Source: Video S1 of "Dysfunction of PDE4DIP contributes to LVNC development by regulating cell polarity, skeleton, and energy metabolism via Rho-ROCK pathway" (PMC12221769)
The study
The authors compare cardiomyocytes made from induced pluripotent stem cells (hiPSC-CMs) of LVNC patients and normal controls (NC), and change PDE4DIP levels in rat H9C2 cells and neonatal rat primary cardiomyocytes, to study cell polarity, cytoskeleton and energy metabolism.

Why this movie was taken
By its number and file order, it belongs to the check on human hiPSC-CMs at day 30 of induction. The supplement lists LVNC and NC cells under Video 1, but this file has one unlabelled panel, so which line is shown is unsure. Three video files exist for two descriptions, so neonatal rat primary cardiomyocytes (Video 2) cannot be fully excluded. The view is transmitted light, with no fluorescent marker; the brownish tint carries no stated meaning. The dark red object near the bottom is not identified. There are 228 frames; frame interval, clock and scale are not given.

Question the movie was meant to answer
How do the cells in this culture behave over the recording, and do they show features expected of cardiomyocytes?

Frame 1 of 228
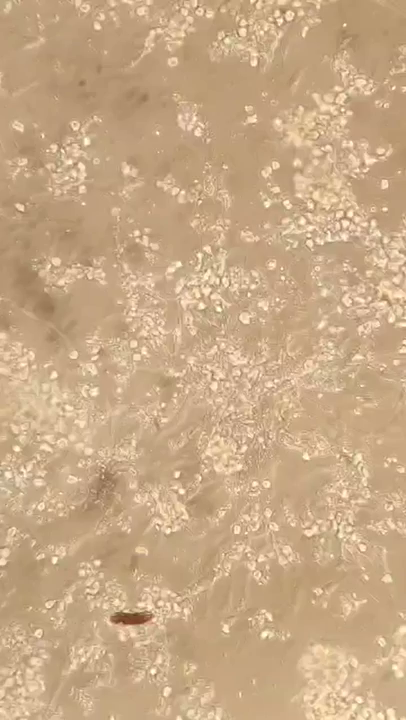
This culture is probably human iPSC-derived cardiomyocytes at about day 30 of induction, although neonatal rat cardiomyocytes cannot be ruled out and the donor line is unknown. Cardiomyocytes of either kind are known to beat without a nerve: membrane currents and calcium cycling depolarise the cell, calcium entry triggers further release from the sarcoplasmic reticulum, and myosin pulls on actin until the calcium is pumped back. Gap junctions pass the impulse on, so coupled cells contract together and tug on passive neighbours. The recording tests whether these cells do this, a basic check before asking how PDE4DIP affects polarity, cytoskeleton and energy supply.

Here the cells have sorted into islands and strands of rounded, highly refractile bodies, lying on or among a flatter, low-contrast layer whose elongated cells and thin processes run between clusters, most densely near the middle. Such bridges could carry force or current, but junctions cannot be seen. The rounded bodies are thick or loosely attached; some are probably dying cells or debris, and without a marker they cannot be told from compact myocytes. The flat layer may include stromal cells. Sarcomeres are not resolved, and one still cannot show beating, so cardiac identity now rests on rhythmic, local shortening in later frames.

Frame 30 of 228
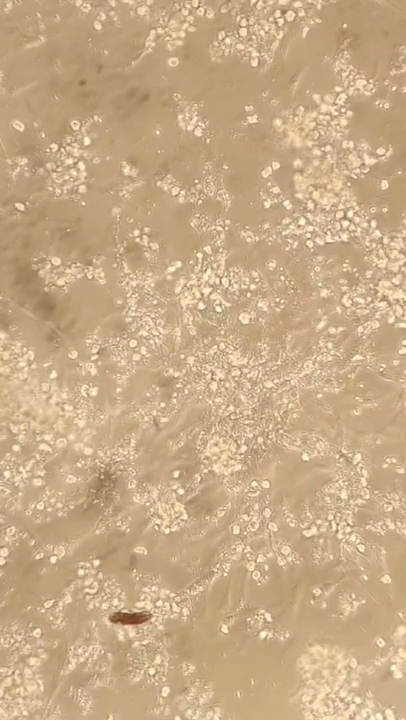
The central network beats once in this stretch. Its upper and lower halves draw together across a common middle line, and its outer side is pulled in toward the same line, starting at about frame 7 and peaking at frame 10; the cells are back in place by about frame 17. The approach is small, about a sixth of a rounded cell's width, so it is easily missed unless neighbouring moments are compared. It is local shortening and not movement of the view, because opposite sides move toward each other while the islands outside mostly stay still.

A twitch of this form is what calcium-triggered shortening predicts: calcium rises, crossbridges cycle and the cells shorten, then calcium is pumped away and they relax more slowly. Here the rise takes about three frames and the return about six. Many cells shorten together, so they are probably electrically coupled, although junctions cannot be seen. A few rounded cells in the strand below shift slightly toward the network at the same moment. The large clumps and the cells beside the dark object do not join in. The sharper outlines come from a culture-wide change in the picture and say nothing about the cells. One beat shows contractile cells but not yet a rhythm.

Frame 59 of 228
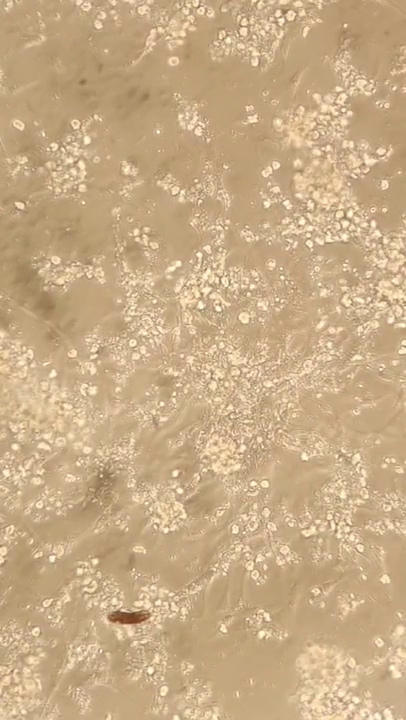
The culture rests through this interval. The central network, which twitched near frame 10, holds its relaxed shape, and neither its two halves nor the strand cells below draw together again. The cluster beside the dark object also keeps its spacing. The slight slip of the dark object is shared by its surroundings, so the cells do not cause it.

This is what diastole should look like. Between beats cytosolic calcium is low and few crossbridges are attached, so the cells stay at one length while the membrane drifts toward the next threshold. In hiPSC-derived cardiomyocytes, that drift depends on spontaneous calcium release from the sarcoplasmic reticulum, which drives an inward current through the sodium-calcium exchanger (PMC4586503); whether it applies here depends on the cells being of that kind. The network does not creep shorter during the pause, so there is no sign of incomplete relaxation or contracture. With about 49 frames gone since the first peak and no second beat, the rhythm, if there is one, is slow compared with the twitch itself.

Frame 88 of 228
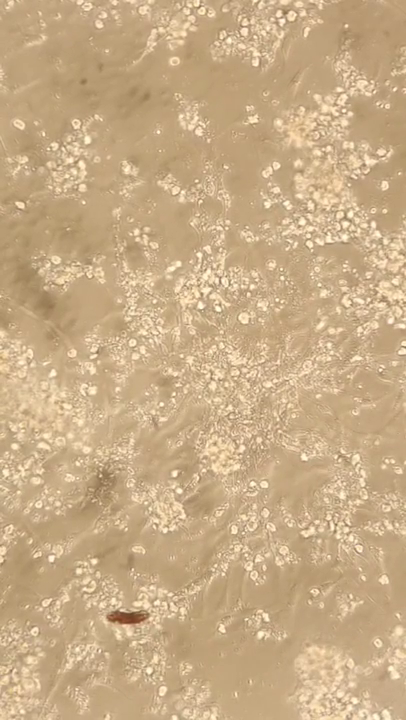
The culture is still at rest. The central network holds its relaxed length, and in the strand below it, where cells shifted slightly during the first twitch, the thin processes running onto the flat layer keep their length and angle. The isolated cells at their tips are not drawn in, and the flat cells beneath show no passing wrinkle, so no detectable force is reaching them.

The pause since the first peak is now about 78 frames, several times longer than the twitch. The network is therefore a slow pacemaker, or its pacemaking is irregular; one beat cannot tell these apart. Slow diastolic depolarisation would give such a pause, as would a load of non-myocytes that draw current from a small group of myocytes. In neonatal rat co-cultures, beating slows as the fraction of fibroblasts rises (PMC4632504), and the flat layer here could include such cells, but that is a guess. The rounded bodies elsewhere neither spread, bleb nor detach, so their viability is unresolved.

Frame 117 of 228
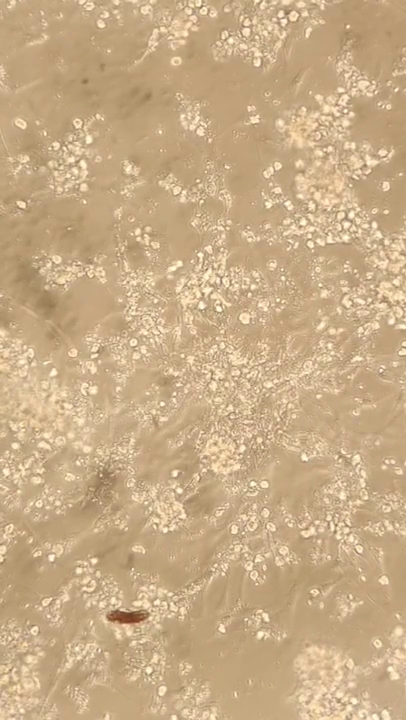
The central network beats a second time, repeating the first twitch closely. It begins to shorten at about frame 89, is tightest near frame 93 and has relaxed by about frame 100, with the same parts moving in the same directions by about the same amount. Such repetition is what coupled myocytes firing as one unit should give, since the same cells are excited each time. The peak comes about 83 frames after the first, so rest takes up most of the cycle.

The twitch is not wholly confined to the network. Rounded cells in the strand below move toward it by roughly half as much, the near edge of the compact clump beside it is drawn slightly inward, and a few cells along the near border of the large, probably multilayered island shift in time with it. The cells between network and strand hardly move, so the strand may contain its own myocytes excited by the same impulse; pulling along processes is the other possibility. The core of the large island does not tighten and release, so it is resting, uncoupled or not muscle. Cells across the upper field also slip together, including isolated ones, which is movement of the view. Nothing here links the rhythm to PDE4DIP or LVNC.

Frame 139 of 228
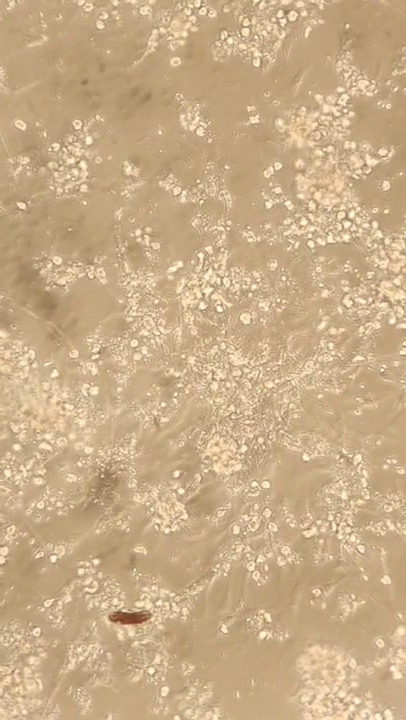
The network is again at rest between beats. Its halves hold their relaxed spacing, as do the cells bordering the dark object, and the compact clump above them neither tightens nor pulls on the flat layer. The relaxed shape matches that of the earlier pause, so the second twitch relaxed fully and left no lasting shortening.

The only motion belongs to the view. The lower islands, the dark object and isolated cells slide the same way, while the uppermost cells move less and the opposite way, which fits a small rotation of the whole field that changes direction partway through the interval. A twitch looks different: it draws neighbours toward a local line and lets them go within about ten frames. This rest is expected, since only about 46 frames have passed since the last peak and the first cycle lasted about 83. The rounded cells outside the network still do not bleb or detach, so whether they are living, resting myocytes or dying cells remains open.

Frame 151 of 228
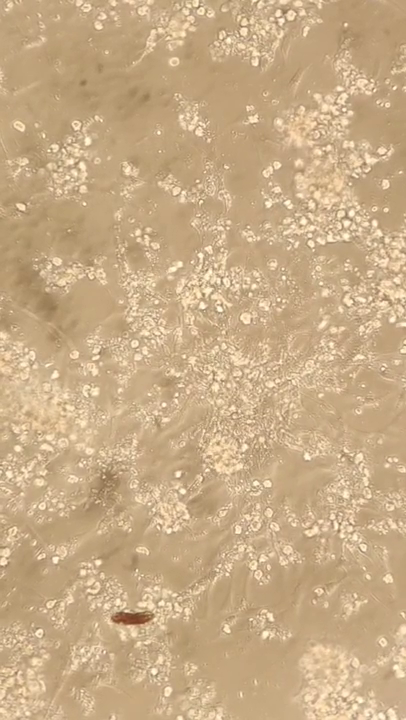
The network starts its third beat just as this interval ends. It stays relaxed until about frame 149, then its upper and lower halves begin to close at frame 150, and by frame 151 they have covered about two thirds of the distance reached in a full twitch. The fast start fits excitation-contraction coupling: once the action potential opens calcium channels, release from the sarcoplasmic reticulum makes many crossbridges form almost at once.

This shortening has to be separated from a stronger movement of the view in the same frames. The clusters around the dark object creep one way and the uppermost cells slip the opposite way, which is rotation of the whole field. Within that motion, the cells around the dark object and the curved cell above them keep their spacing, so they are not contracting. Only the network and a few neighbouring cells change distance from one another. This beat comes sooner than the one before it did, so the rhythm is not strictly regular.

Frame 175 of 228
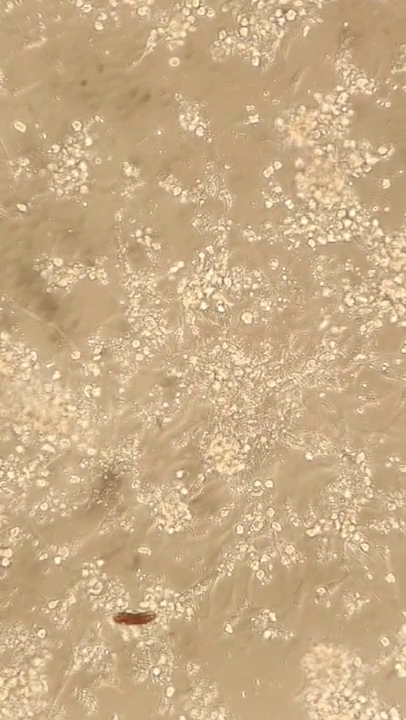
The network completes its third beat and then rests. It is tightest at about frame 153, half relaxed by frame 155 or 156 and back to its resting spacing by about frame 159. The strand cells below it move in and return with it, and the near edge of the compact clump shifts slightly toward it. Relaxation again takes longer than shortening, as expected when calcium must be pumped back into the sarcoplasmic reticulum and out of the cell before crossbridges let go.

The peak follows the previous one by about 60 frames, against about 83 for the first cycle, so the rhythm is repeated but uneven. Irregular pacemaking is common in immature or sparse cultures and does not by itself point to disease. The size of the twitch is similar to the earlier ones, so the shorter pause did not clearly weaken it, which suggests that calcium stores had refilled. The cells around the dark object keep their spacing throughout, and the lower clusters go on sliding with the view while the uppermost cells stay almost in place.

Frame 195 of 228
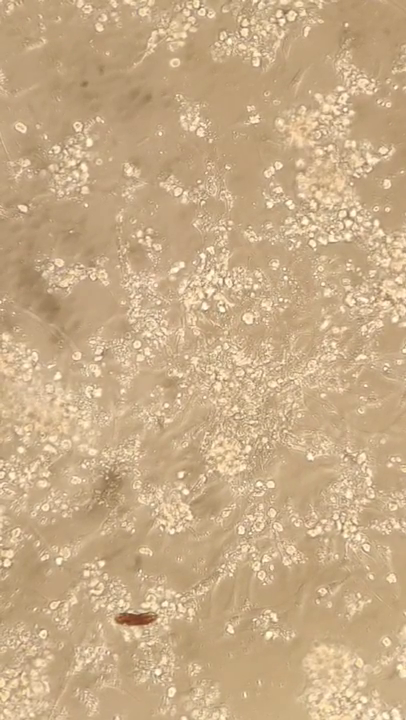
The culture rests between beats. The central network holds its relaxed spacing about 42 frames after its last peak. In the strand below, the rounded cells keep their spacing and the thin processes fanning from them onto the flat layer neither shorten nor spring back. The tapered cell lying just outside this strand also keeps its length. The lower islands and the dark object slip a little further in the same direction, continuing the drift of the view.

This pause is within the range of the earlier ones, so the lack of movement is diastole and not a failure to fire. The tapered cell's shape shows that at least some cells are spread and attached. Such a shape usually depends on adhesions and a standing cytoskeletal tension, which non-muscle cells also have, so it is not evidence of a cardiomyocyte; the cells that have shown themselves contractile are those of the network and probably a few near it. Migration and process retraction usually take minutes or longer, so their absence says little about viability in a short clip.

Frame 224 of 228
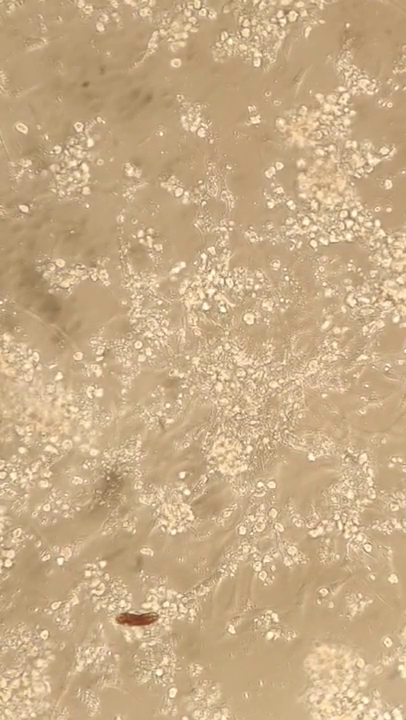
The network beats a fourth time. It starts to shorten at about frame 206, stays tight from about frame 208 to 210 and has relaxed by about frame 215, again by drawing its two halves and its outer side toward the same middle line. Rounded cells of the branching strand below are drawn toward it and return, by about half as much. The large clump at the lower edge neither tightens nor releases, so contraction involves only a small part of the field.

The peaks are now about 83, 60 and 57 frames apart, with similar twitch sizes, so this is repeated, spontaneous and local shortening, the feature expected of cardiomyocytes. An outside knock to the dish would move everything together and would not pull opposite sides inward. The slow slip of the whole field in this interval is almost pure sideways movement of the view. The still islands could hold myocytes that are uncoupled, at rest or too weak to move attached cells, or they could be non-myocytes or dying cells. Troponin staining would separate identity, and a calcium indicator would show whether they fire with the network. Without a known line or matched control, the rhythm cannot be assigned to LVNC or PDE4DIP.

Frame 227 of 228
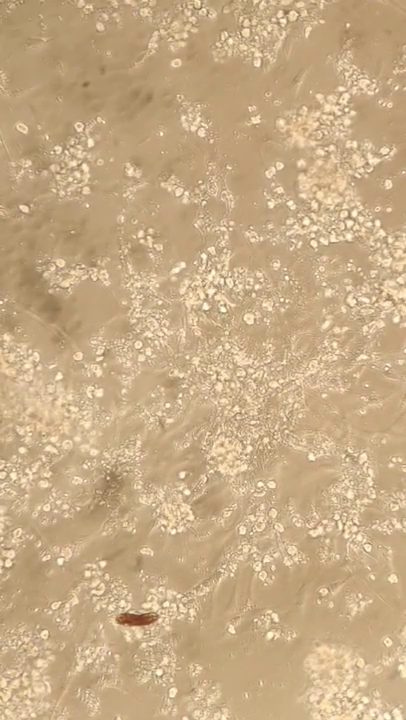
The culture is at rest over these last moments. The central network holds its relaxed spacing about 17 frames after its fourth peak, and in the sparse upper islands the rounded cells keep their spacing, the beaded strand running down to the network stays the same length, and the isolated cells on the flat layer are not tugged. With so few moments, and pauses of tens of frames between beats, no contraction is expected here.

The recording therefore closes in diastole, with the network back at the shape it had between earlier beats. It has beaten spontaneously, relaxed fully each time and kept its attachments, which supports the presence of functional, probably coupled cardiomyocytes in this one region. The rest of the field has not shown itself contractile, and its cells could be quiescent myocytes, non-myocytes or dying cells.

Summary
Cardiomyocytes shorten when depolarisation lets calcium in, more calcium leaves the sarcoplasmic reticulum and myosin pulls on actin; they relax as calcium is pumped away. This culture, hiPSC-CMs or neonatal rat cardiomyocytes of unknown line, has islands and strands of rounded, refractile cells on or among a flatter layer of elongated cells.

The central network beats four times, with peaks near frames 10, 93, 153 and 210. In each beat its two halves and outer side draw together across one middle line, by about a sixth of a rounded cell's width, and return within about ten frames; shortening takes three to four frames and relaxation about six. The same cells move in the same directions each time. The intervals of about 83, 60 and 57 frames show a repeated but uneven rhythm. The beating network covers only about 6 to 7% of the field. Strand cells below it move with it by about half as much, and scattered cells elsewhere, such as those at the near border of the large island, shift slightly in time with it. Most other islands stay still.

The whole view also moves: it turns slowly one way until about frame 129, then turns back and slides sideways. No clear migration, division or detachment appears. Real time is unknown, so only frame numbers are given.

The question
Yes, in part: some cells in this culture show the behaviour expected of cardiomyocytes. They contract spontaneously, locally, together and repeatedly (frames 8 to 16, 90 to 99, 150 to 159 and 206 to 214), and rest fully in between. Most of the field does not visibly contract, so it may hold quiescent or uncoupled myocytes, non-myocytes or dying cells. Sarcomeres, polarity and energy metabolism cannot be judged here.

The line remains open. The paper's other two movies show dense, continuous sheets in which almost the whole field contracts, with twitches lasting about twice as many frames. One sheet beats steadily about every 62 frames and the other unevenly. If all three were filmed at the same speed, this sparse culture with short twitches is the odd one out. It could be the rat culture, or a human line that differentiated or survived less well. In hiPSC-CMs from patients with another LVNC-linked mutation, in PLEKHM2, beating was slower than in the family control (PMC10288792), but with no label or matched control nothing here can be attributed to LVNC or PDE4DIP.

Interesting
The lower flank of the network, beside its compact clump, reaches half its shortening slightly before the upper part in all four beats, by about half to one frame. This could mark where the impulse starts. The lag is close to the time resolution, so my confidence is low; faster filming with a calcium or voltage dye would test it.

Strand cells below the network move with every beat, while the cells between them and the network hardly move. They may be a second group of myocytes excited by the same impulse, or passive cells pulled along processes. I am sure of the shared timing but not of the cause. Connexin 43 staining, calcium imaging, or cutting the connecting processes would decide.

Contraction stays in one region although rounded cells fill many islands. The flat layer may separate islands electrically, and it may also slow the network: in neonatal rat co-cultures, beating slows as the fibroblast fraction rises (PMC4632504). Troponin T and vimentin staining with a live/dead stain would show which islands are muscle and alive.

PDE4DIP is reported to anchor protein kinase A near myosin-binding protein C and troponin I in the sarcomere (described in PMC9357604). A change in its level might therefore alter how twitch strength and relaxation respond to adrenergic drive. Measuring this network's twitch before and after isoprenaline, in matched lines, would test that.

